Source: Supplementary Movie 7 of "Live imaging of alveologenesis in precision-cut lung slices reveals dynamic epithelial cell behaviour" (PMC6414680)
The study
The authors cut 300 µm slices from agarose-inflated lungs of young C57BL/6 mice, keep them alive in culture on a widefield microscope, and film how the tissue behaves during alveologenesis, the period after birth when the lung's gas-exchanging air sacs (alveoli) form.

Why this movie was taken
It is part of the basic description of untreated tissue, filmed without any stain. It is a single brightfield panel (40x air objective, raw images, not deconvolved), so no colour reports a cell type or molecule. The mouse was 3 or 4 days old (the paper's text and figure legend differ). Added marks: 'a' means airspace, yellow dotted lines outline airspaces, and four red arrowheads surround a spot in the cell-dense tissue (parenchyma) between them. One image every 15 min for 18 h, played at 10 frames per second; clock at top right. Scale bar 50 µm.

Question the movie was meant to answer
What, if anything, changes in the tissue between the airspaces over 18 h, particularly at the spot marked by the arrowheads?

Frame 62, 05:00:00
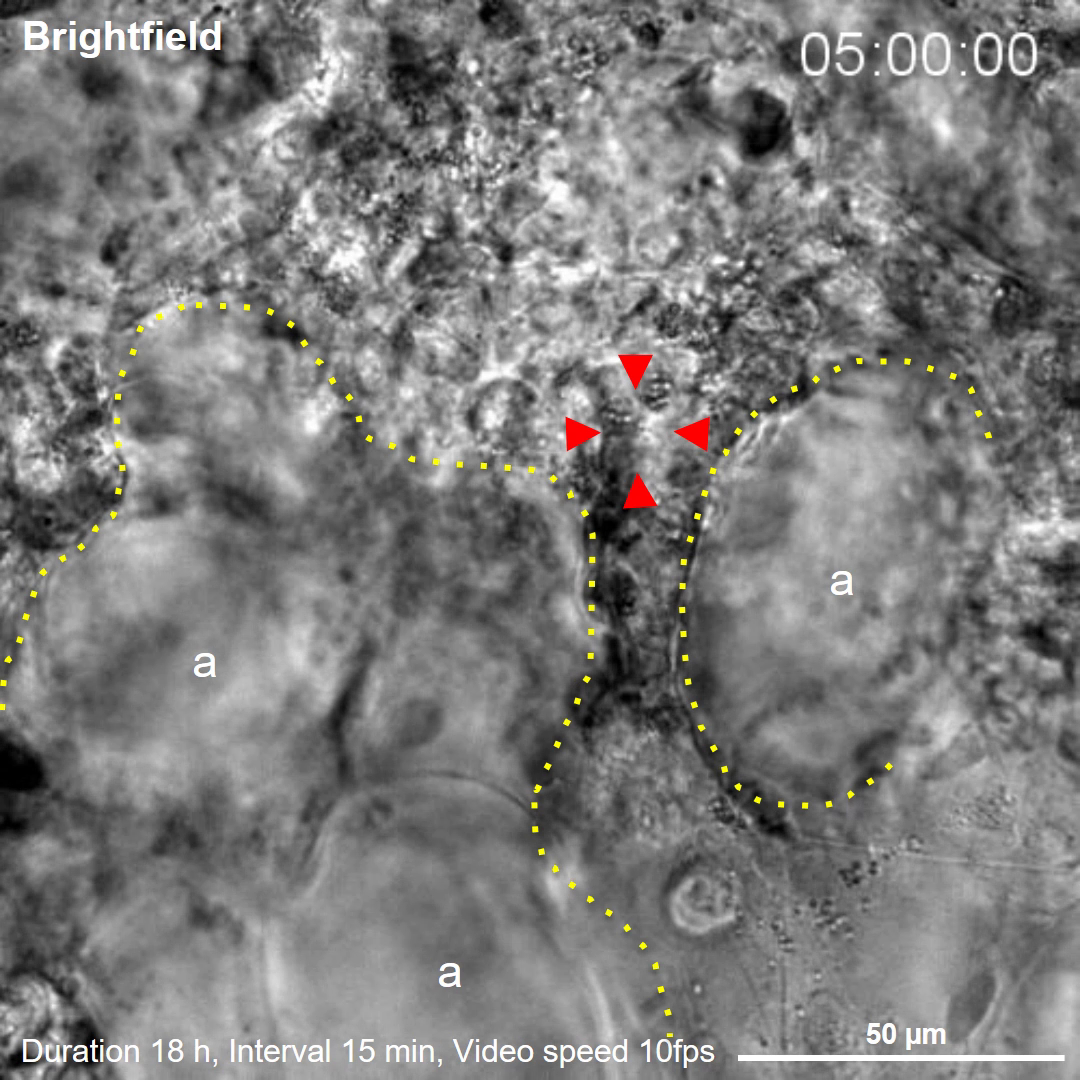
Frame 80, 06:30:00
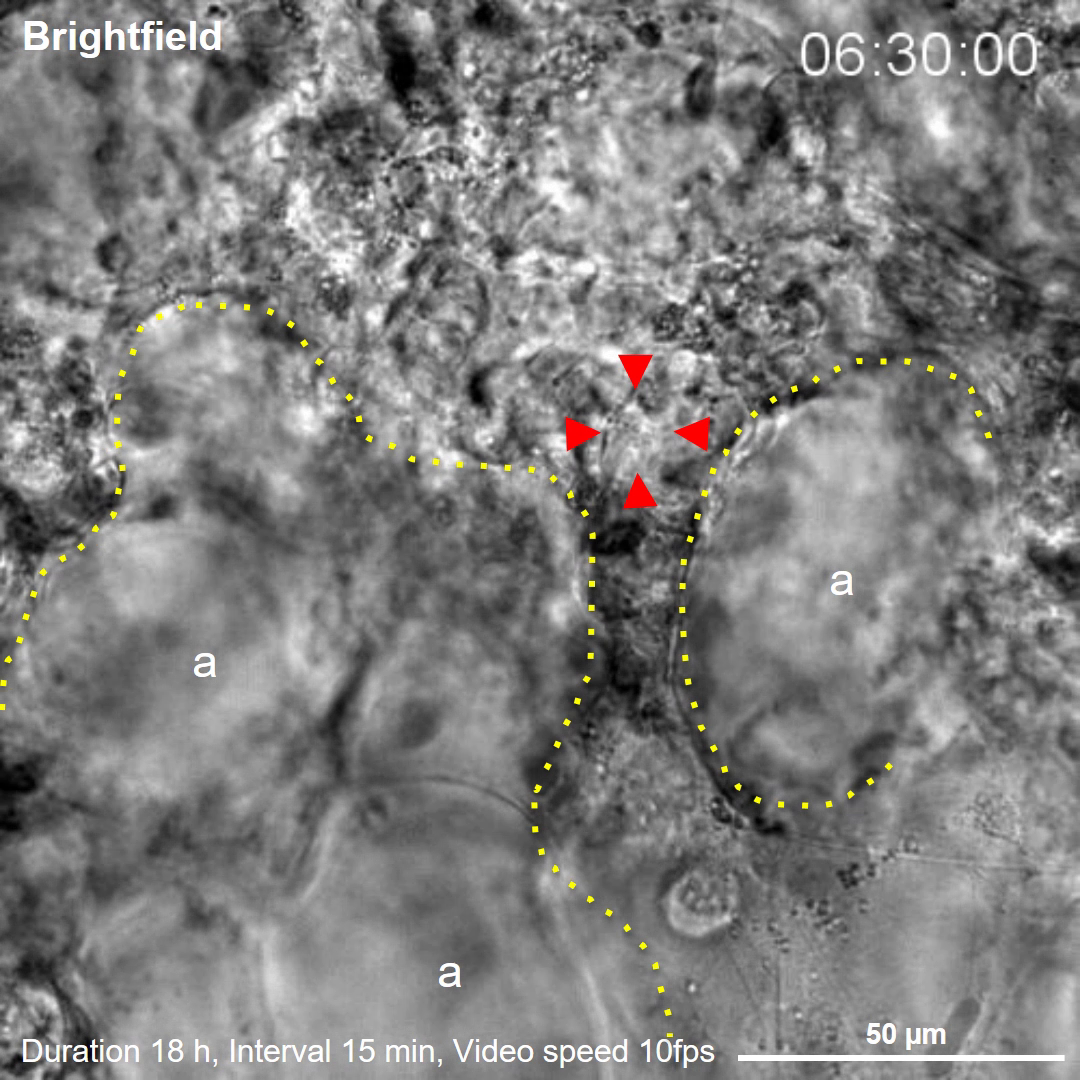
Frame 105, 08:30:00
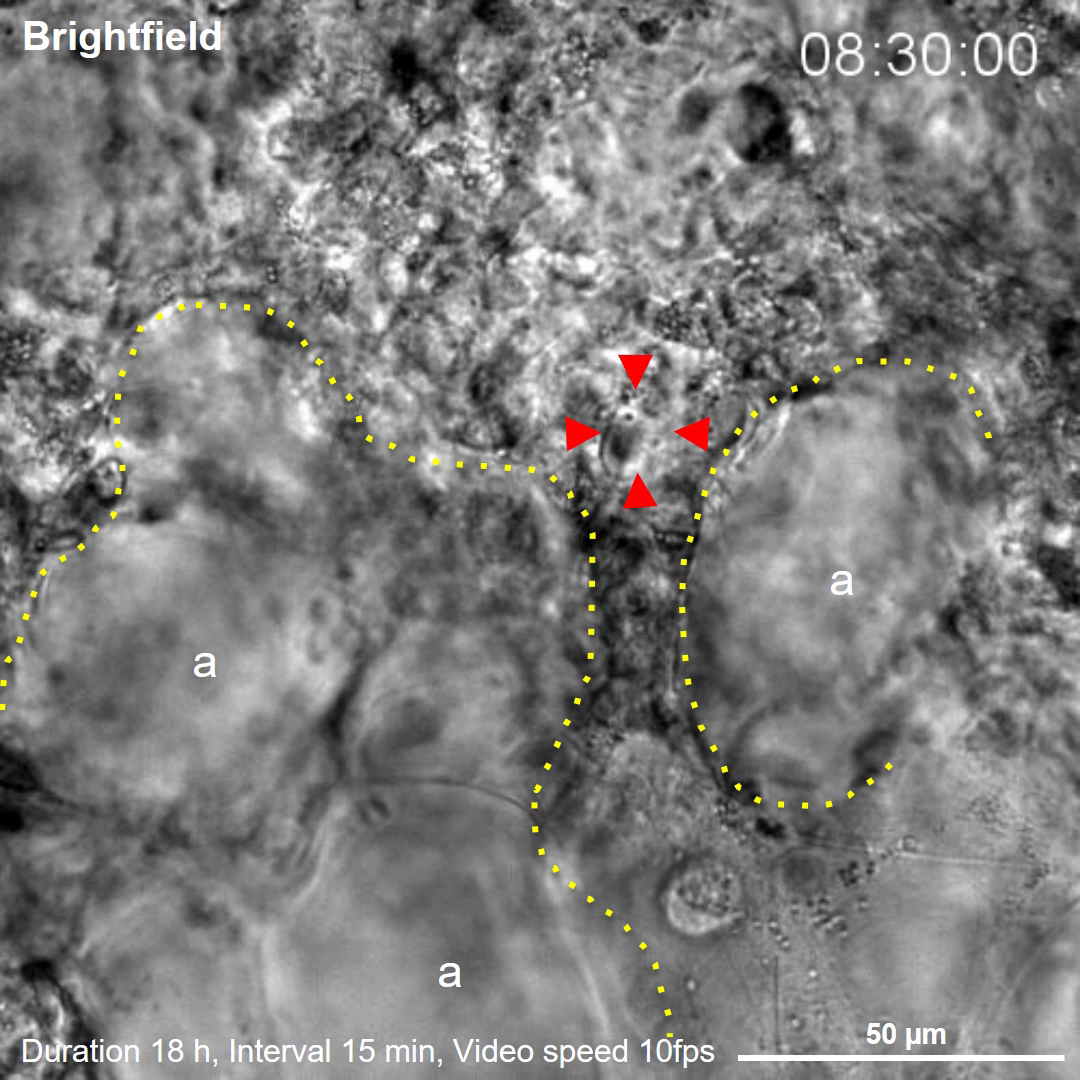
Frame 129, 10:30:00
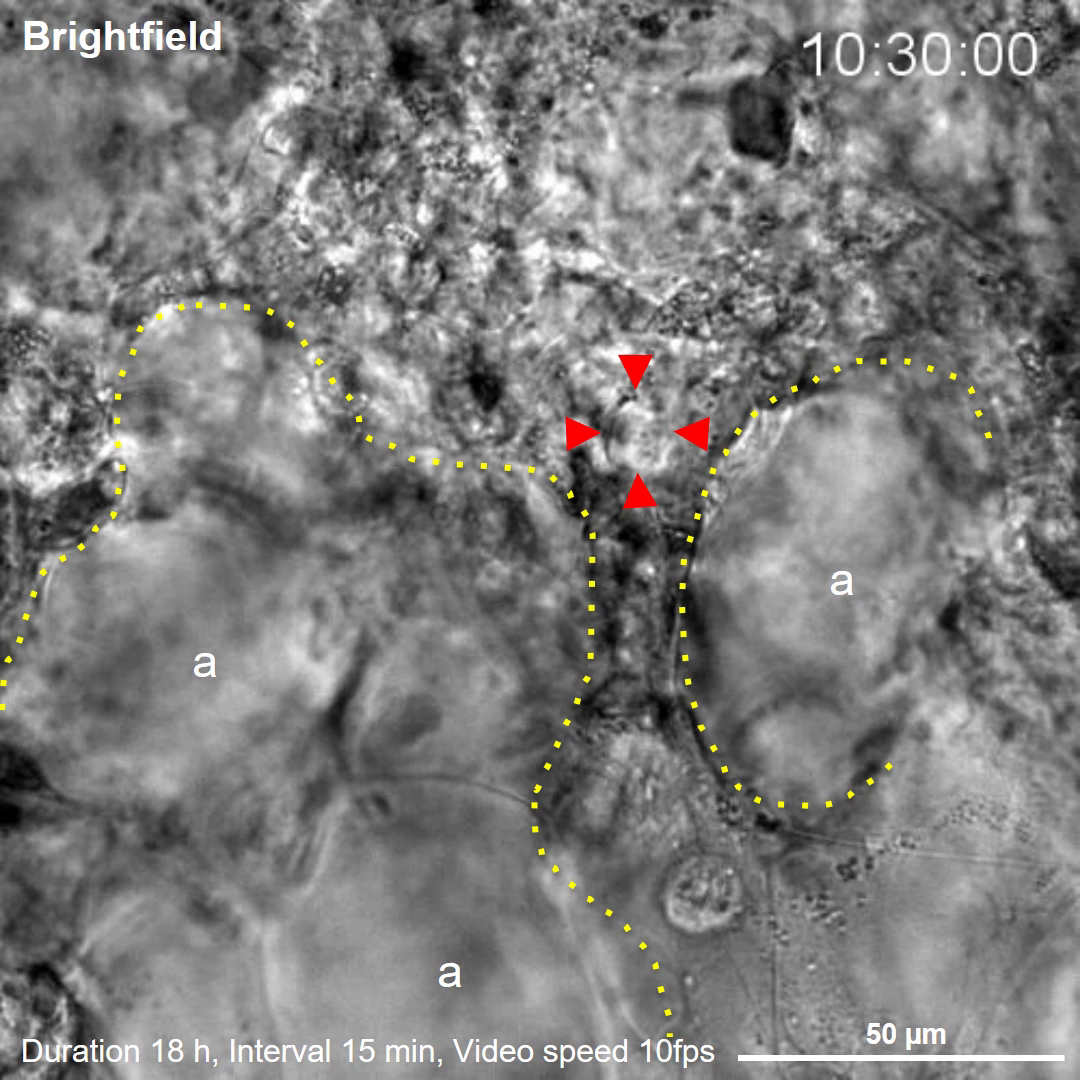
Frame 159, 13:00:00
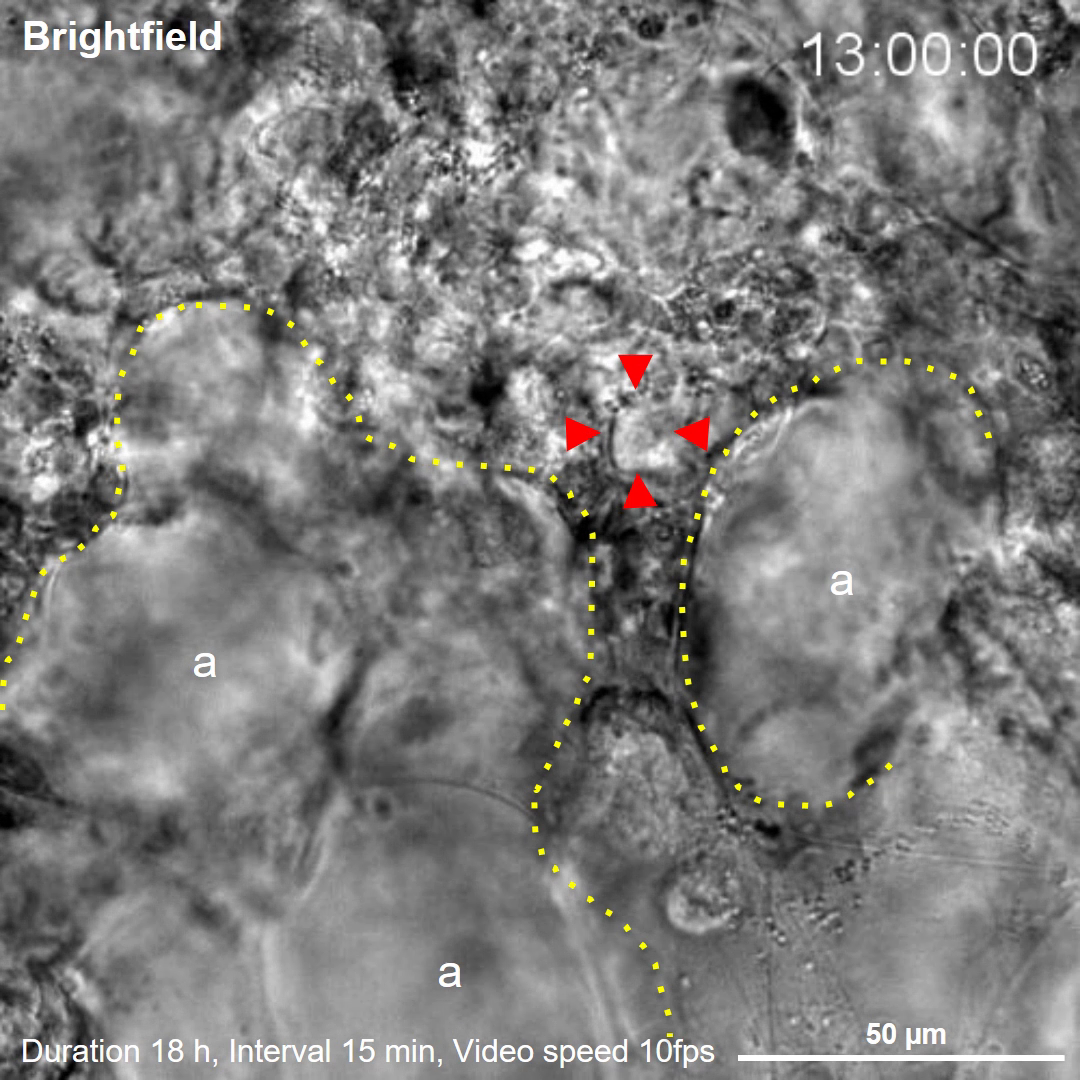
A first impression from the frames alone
The clearing gains a lasting edge but does not grow: its boundary matures while its size stalls. Seen: the right side turns pale by about 04:30. At about 06:15 the pale area spreads and gains a thin left edge. From 13:00 to 18:00 that edge becomes darker, thinner and longer, running from the granular upper rim around the base. The width stays near 8-10 µm and narrows slightly at the end. Known: pressure-driven lumens usually enlarge as fluid is pumped in. Inference: cells may open a gap by rearranging and then stabilise its border without inflating it, giving a two-step process of opening then arrest. The slice has no breathing or air pressure, which could explain the arrest. A clear cell or vacuole is not excluded.

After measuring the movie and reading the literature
A lung "hollow" gains an edge without growing
In one living slice of newborn mouse lung, a pale spot published as a steadily widening new airspace is already about 10 µm wide after six to eight hours and does not widen in that plane afterwards, while its left edge becomes sharp; whether it is a real cavity or a clear cell cannot be told.

What decides the biology could not be tested: there is one stain-free plane of one spot, no z-stack of it, and no marker. The account below is of what is seen.

Alveoli are thought to form by subdivision of airspaces, but the source paper also proposes hollowing, the opening of a hole in dense tissue. Movie 7 is its brightfield example, said to widen from 3.8 µm at 9 h to 8.5 µm at 18-19 h, and its scheme shows a small hole that widens and deepens.

The first reader's observation holds with changes. By 15-18 h the left border is stronger than in all 460 comparison windows, and its continuous length has grown from about 2 to 8.8 µm. But it is not new at 6 h: a faint line lies there from about 3 h, is nearly lost at about 12 h and is steady only from 13 h.

The spot does not widen in this plane once clear. Across 48 measurement settings, none shows growth of 1 µm or more after 6.25 h; 43 show slight narrowing, but this is weak and partly the left edge moving inwards, so I claim only absence of widening. The same code detects a synthetic disc growing as the paper describes. At 9 h, 16 of 16 settings read more than 10 µm. The 9 h bar in Fig. 4a seems to span only the left part of the zone, where a dark body then sits in the movie; this mapping is approximate. Growth before 6-8 h is compatible with both accounts.

A feature noticed afterwards: until 12.25 h the interior brightness jumps more than nearly all 210 control boxes, then falls to the tissue median. It falls in 12 of 12 shifted boxes, though the right side flickers less. Remote jitter does not predict it, but neither does it predict two of the control boxes, so local motion is likely rather than proven.

A pocket, a clear cell and a slowly drifting rounded object remain possible. 'Boundary becomes sharper' is the fact; 'boundary matures' and 'arrest from missing pressure' are untested. Slices elsewhere form alveoli without breathing forces, and lumens can expand independently of pressure.

Repeat evidence is 1 of 2 hollows in one other field: B plateaus, A keeps growing in the raw movie but not in its deconvolved version.

The useful result is narrow: the published steady widening of this example is not seen after 6 h in the plane shown. The authors' own 50-60 µm z-stacks could show whether an existing object came into view.

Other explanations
All concern this one event; no test here separates the first two. Exclusive alternatives to the 50% above:
(a) New gap opened by rearrangement, border then stabilised without inflation (first reader): about 25%. For: pale area spreads at about 6 h (bright run 4 to 10 µm), flicker ends, edge sharpens, width flat. Against: edge predates opening; no marker, no z; hollow A raw keeps growing.
(b) Steadily widening airspace as published: about 10%. For: authors' own measurement, and growth from 0 to about 10 µm before 6-8 h is compatible with the movie; growth in z untested. Against: 0 of 48 settings show widening after 6.25 h; 16 of 16 read over 10 µm at 9 h.
(c) Static object with slow focal drift only: about 15%. For: widefield, tissue drifts. Against: local flicker not shared with remote regions. Slow local z drift cannot be excluded.
A clear cell or vacuole rather than a pocket is a sub-case of the best explanation (roughly half of it); nothing decides.
Arrest from missing breathing or pressure: untested; PMC11949025 sees alveolar outgrowth in slices without breathing forces.

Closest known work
Nearest: PMC6414680 (source, opened): same event; what is left as new is that the width does not rise after about 6 h in the movie, that the edge sharpens later, and that the interior goes quiet.
PMC8460836 (opened in passages): MDCK lumens can expand by a pressure-independent route; shares 'not pressure-inflated', differs in tissue and in that those lumens grow.
PMC11949025 (opened in passages): 3D imaging of lung slices, alveoli by epithelial ballooning through mesenchymal rings; different mechanism, no stalled pocket in the passages read.
PMC8445475 and PMC11550478: search abstracts only, small-lumen coarsening theory and staged lumen opening in zebrafish.

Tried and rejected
- Fast focus jitter as cause of flicker: not supported. Remote-region regression predicts old wall (0.61-0.68) and parenchyma boxes (0.28-0.46) but not the site; it also failed to predict a neck box and a cell rim (0.05-0.13), so the test is not fully specific. Slow z drift not excluded.
- Strong narrowing: reduced to 'no widening' after 48 settings.
- Smoothed width tracker: biased to flat, replaced.
- Pale-area threshold: roughly 75-113 µm2 after 6 h with two dropouts, with a slight late rise; this goes mildly against shrinkage.
- Round cell as size ruler: fit hit search limits.
- Hollow A as a repeat: raw and deconvolved disagree.
- Repeat frames identified and removed.

